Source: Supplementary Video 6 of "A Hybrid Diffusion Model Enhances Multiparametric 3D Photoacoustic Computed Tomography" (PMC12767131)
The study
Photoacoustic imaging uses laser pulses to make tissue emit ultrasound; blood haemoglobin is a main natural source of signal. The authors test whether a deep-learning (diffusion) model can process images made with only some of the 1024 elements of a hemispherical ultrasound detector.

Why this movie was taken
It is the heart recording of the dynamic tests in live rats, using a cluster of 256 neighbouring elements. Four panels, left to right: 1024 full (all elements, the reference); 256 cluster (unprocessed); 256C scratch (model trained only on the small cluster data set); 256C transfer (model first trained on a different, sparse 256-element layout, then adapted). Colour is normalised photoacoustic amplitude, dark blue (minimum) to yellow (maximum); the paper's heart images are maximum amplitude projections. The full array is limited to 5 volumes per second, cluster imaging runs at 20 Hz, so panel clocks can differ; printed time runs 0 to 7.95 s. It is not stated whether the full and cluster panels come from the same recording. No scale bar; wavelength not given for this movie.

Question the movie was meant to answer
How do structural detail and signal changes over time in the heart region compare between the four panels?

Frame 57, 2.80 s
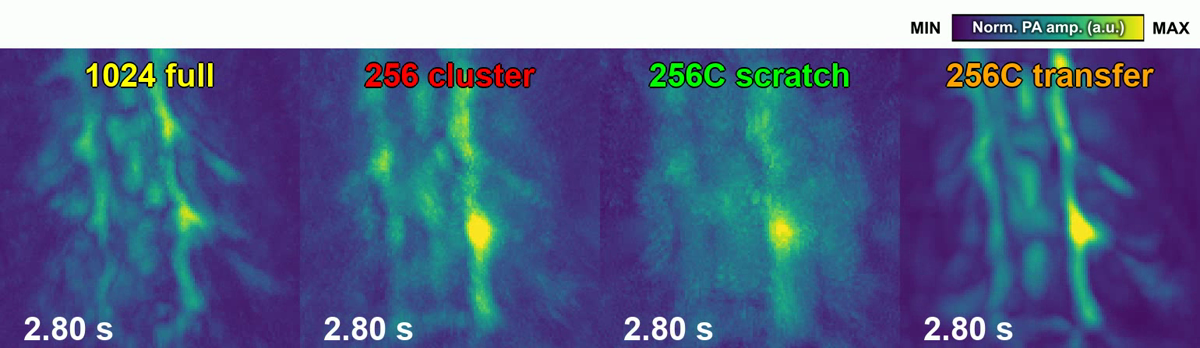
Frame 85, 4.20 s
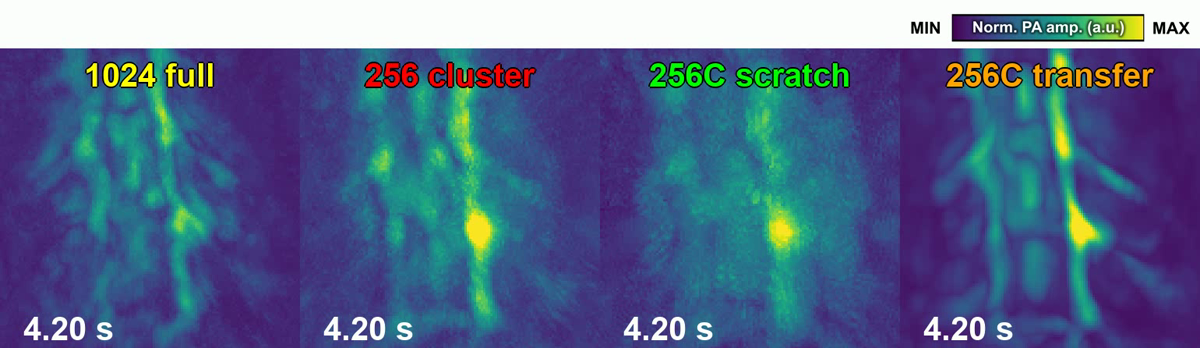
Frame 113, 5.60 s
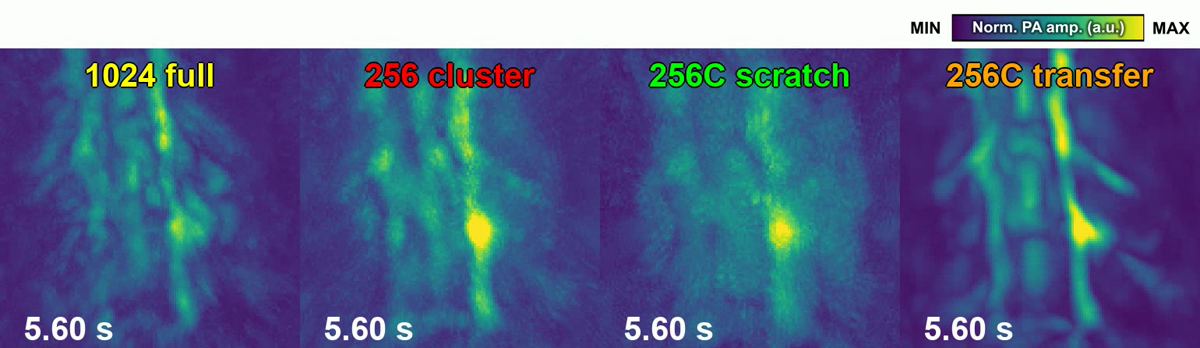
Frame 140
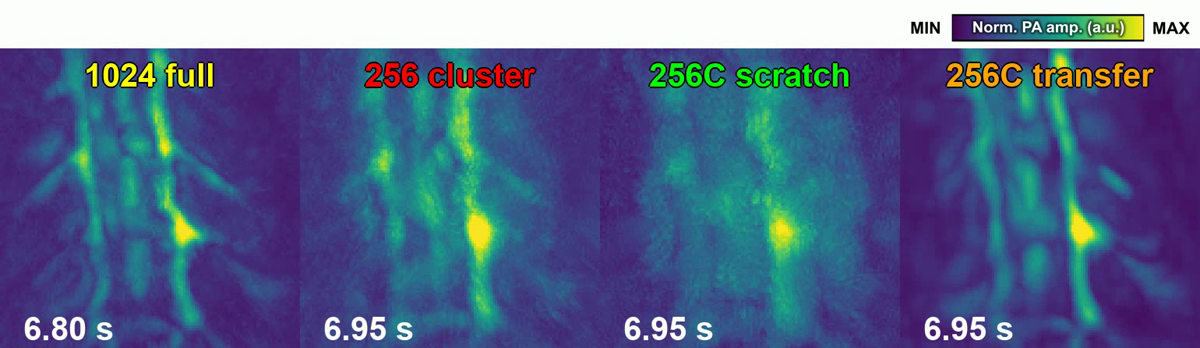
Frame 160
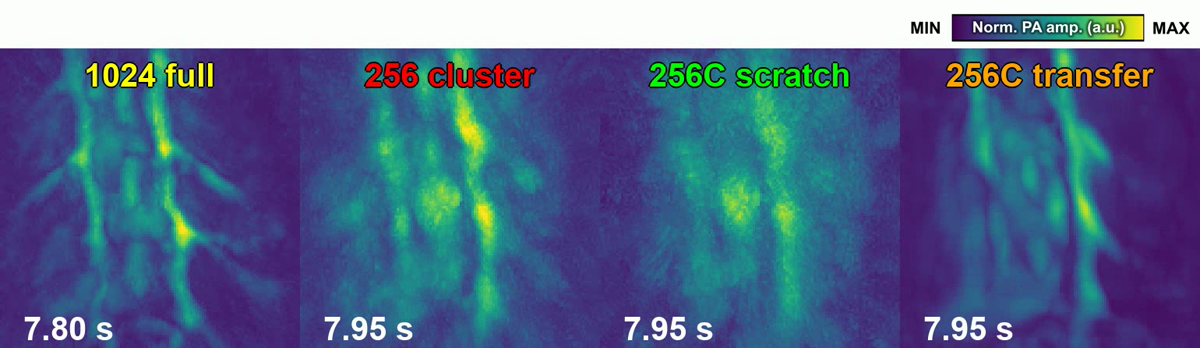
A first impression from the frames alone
Intermediate cardiac phases show an elongated focus between the two trading spots, favouring one sliding structure over two chambers. The notes leave open whether patch and small focus are two chambers or one moving structure. Around 2.70-3.40 s and again 6.80-7.70 s, several cluster volumes show neither extreme. The midline signal is a short oblique streak or a small spot between the two usual positions (for example 2.80, 3.40, 6.80 and 7.70 s). Signal passing through the gap suits displacement of one blood-filled surface, such as the heart wall or a great vessel under the sternum. Two fixed chambers should only cross-fade in place. Projection and limited-view blur could also merge two cross-fading spots, so this is suggestive only.

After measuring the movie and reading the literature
Two heart spots alternate; no sliding spot seen
In one rat heart recording put in heartbeat order, two flickering midline spots mostly fade in and out at their own places, with no volume best explained by one spot half-way between them, although depth could not be checked.

The decisive tests could not be run: the movie has only projections, no depth, no ECG and one recording. Within that limit, the sliding reading is not supported.

The heart beats at 6.56 Hz and the cluster panel runs at 20 Hz, so about three volumes sample each beat and the sampled phase drifts. Breaths and the poorly phased first segment were removed and 97 volumes ordered by phase. The intermediate frames the reader noticed are real: frames 57, 60, 63, 66, 137, 140, 143 and 146 lie at phase 0.38-0.44. The same phases occur outside the reader's windows (21, 24, 27, 97), as strobing would give.

Their geometry differs from the description. The patch narrows in place to a streak near y 155; later the lower peak is at y 166-170, away from the upper focus. The focus appears near (141, 111) and moves only a few pixels. Two peaks with a darker saddle are present in 6 of 8 volumes at phase 0.36-0.41 and 37 of 37 at 0.41-0.80. The gap is darkest at transition: 123, against 149 and 135.

A fairer fit was then made with measured spot shapes. Cross-fading wins in 40 of 40 transition volumes, but narrowly (12.2 against 12.8), and no volume puts a sliding spot in the middle half of the path. Synthetic sliding spots brighten the gap and give 0 of 20 two-peaked volumes until near the upper end.

Several results go the other way. The shared background is itself two-peaked, so that count is weak alone. A weak peak sits in the gap in 6 of 27 upper-phase volumes. Cross-fading leaves a residual because the patch changes shape. Video 3, the same recording with 128 elements (r=0.98), has a dark gap at transition too, but sliding fits better in 9 of 40 volumes with equal medians, and 23 of 27 upper-phase volumes have a peak in the gap box. I therefore put 75% on no lateral crossing.

What the sites are is untested. Alternately filling blood spaces are the plain reading; the upper focus, which shifts and weakens with the aperture and has no distinct full-array peak, may be partly a limited-view feature.

Figures 1 and 5 and the text and supplement passages read do not report the spots; Fig 5c plots a box on the bright right-hand vessel. Figs S9 and S10c could not be viewed. The nearest paper opened tracks fixed atrial and ventricular points in mouse at 50 Hz; ECG-gated rat work shows ventricles and atria filling alternately. No new biology remains.

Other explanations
1. One structure sliding laterally (first reader): 0 of 40 volumes favour it in the 256 panel, 9 of 40 in Video 3, none of either at a mid-gap position. About 10%; motion in depth is untested.
2. Upper focus partly a limited-view effect or a fixed vessel modulated by the bright patch: for, in Video 3 it is weaker and about 10 px lower, it is barely present in the scratch panel, and the full-panel mean has no distinct peak there; the fixed left focus brightens slightly in the same phase (about 160 to 187). Against, its larger swing (about 85 to 160). About 30%.
3. One surface whose visible facets switch as it contracts: would also give two places; not separable without depth. About 12%.
4. Breathing or display artefact: breaths were removed and the period is cardiac. About 3%.

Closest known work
Nearest: PMC4486932 (opened, passages): 50 Hz volumetric mouse heart imaging, eight consecutive projections in one beat, traces at fixed atrial and ventricular points. Same: intensity changes at fixed cardiac positions in projections. Differs: mouse, faster, anatomy labelled.
PMC9807634 (opened, passages): ECG-gated rat heart, 11 phases; ventricles largest near time 0, atria near 6/11 T. Same: alternate filling in rat. Differs: ECG and depth sections.
PMC6557887 (opened, passages): 100 Hz mouse heart, beat traces at chambers and heart wall.
PMC6148063, PMC9925423: search hits only, not opened.
Left as new: only that phase sorting of this recording separates the two spots; no new biology.

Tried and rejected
First phase fit: frames 1-11 got a wrong rate (6.73 Hz); bounding it left high residuals, so they were dropped. Gaussian sliding model with that phase (44 of 45): unfair to sliding, replaced by measured spot shapes, which cut the margin to 0.6 grey levels. Two-peak count as sole proof: rejected, the background alone passes. Video 3 as a replicate: rejected, same recording, and equivocal. Depth test: impossible. Searches in checks gave no closer hit.

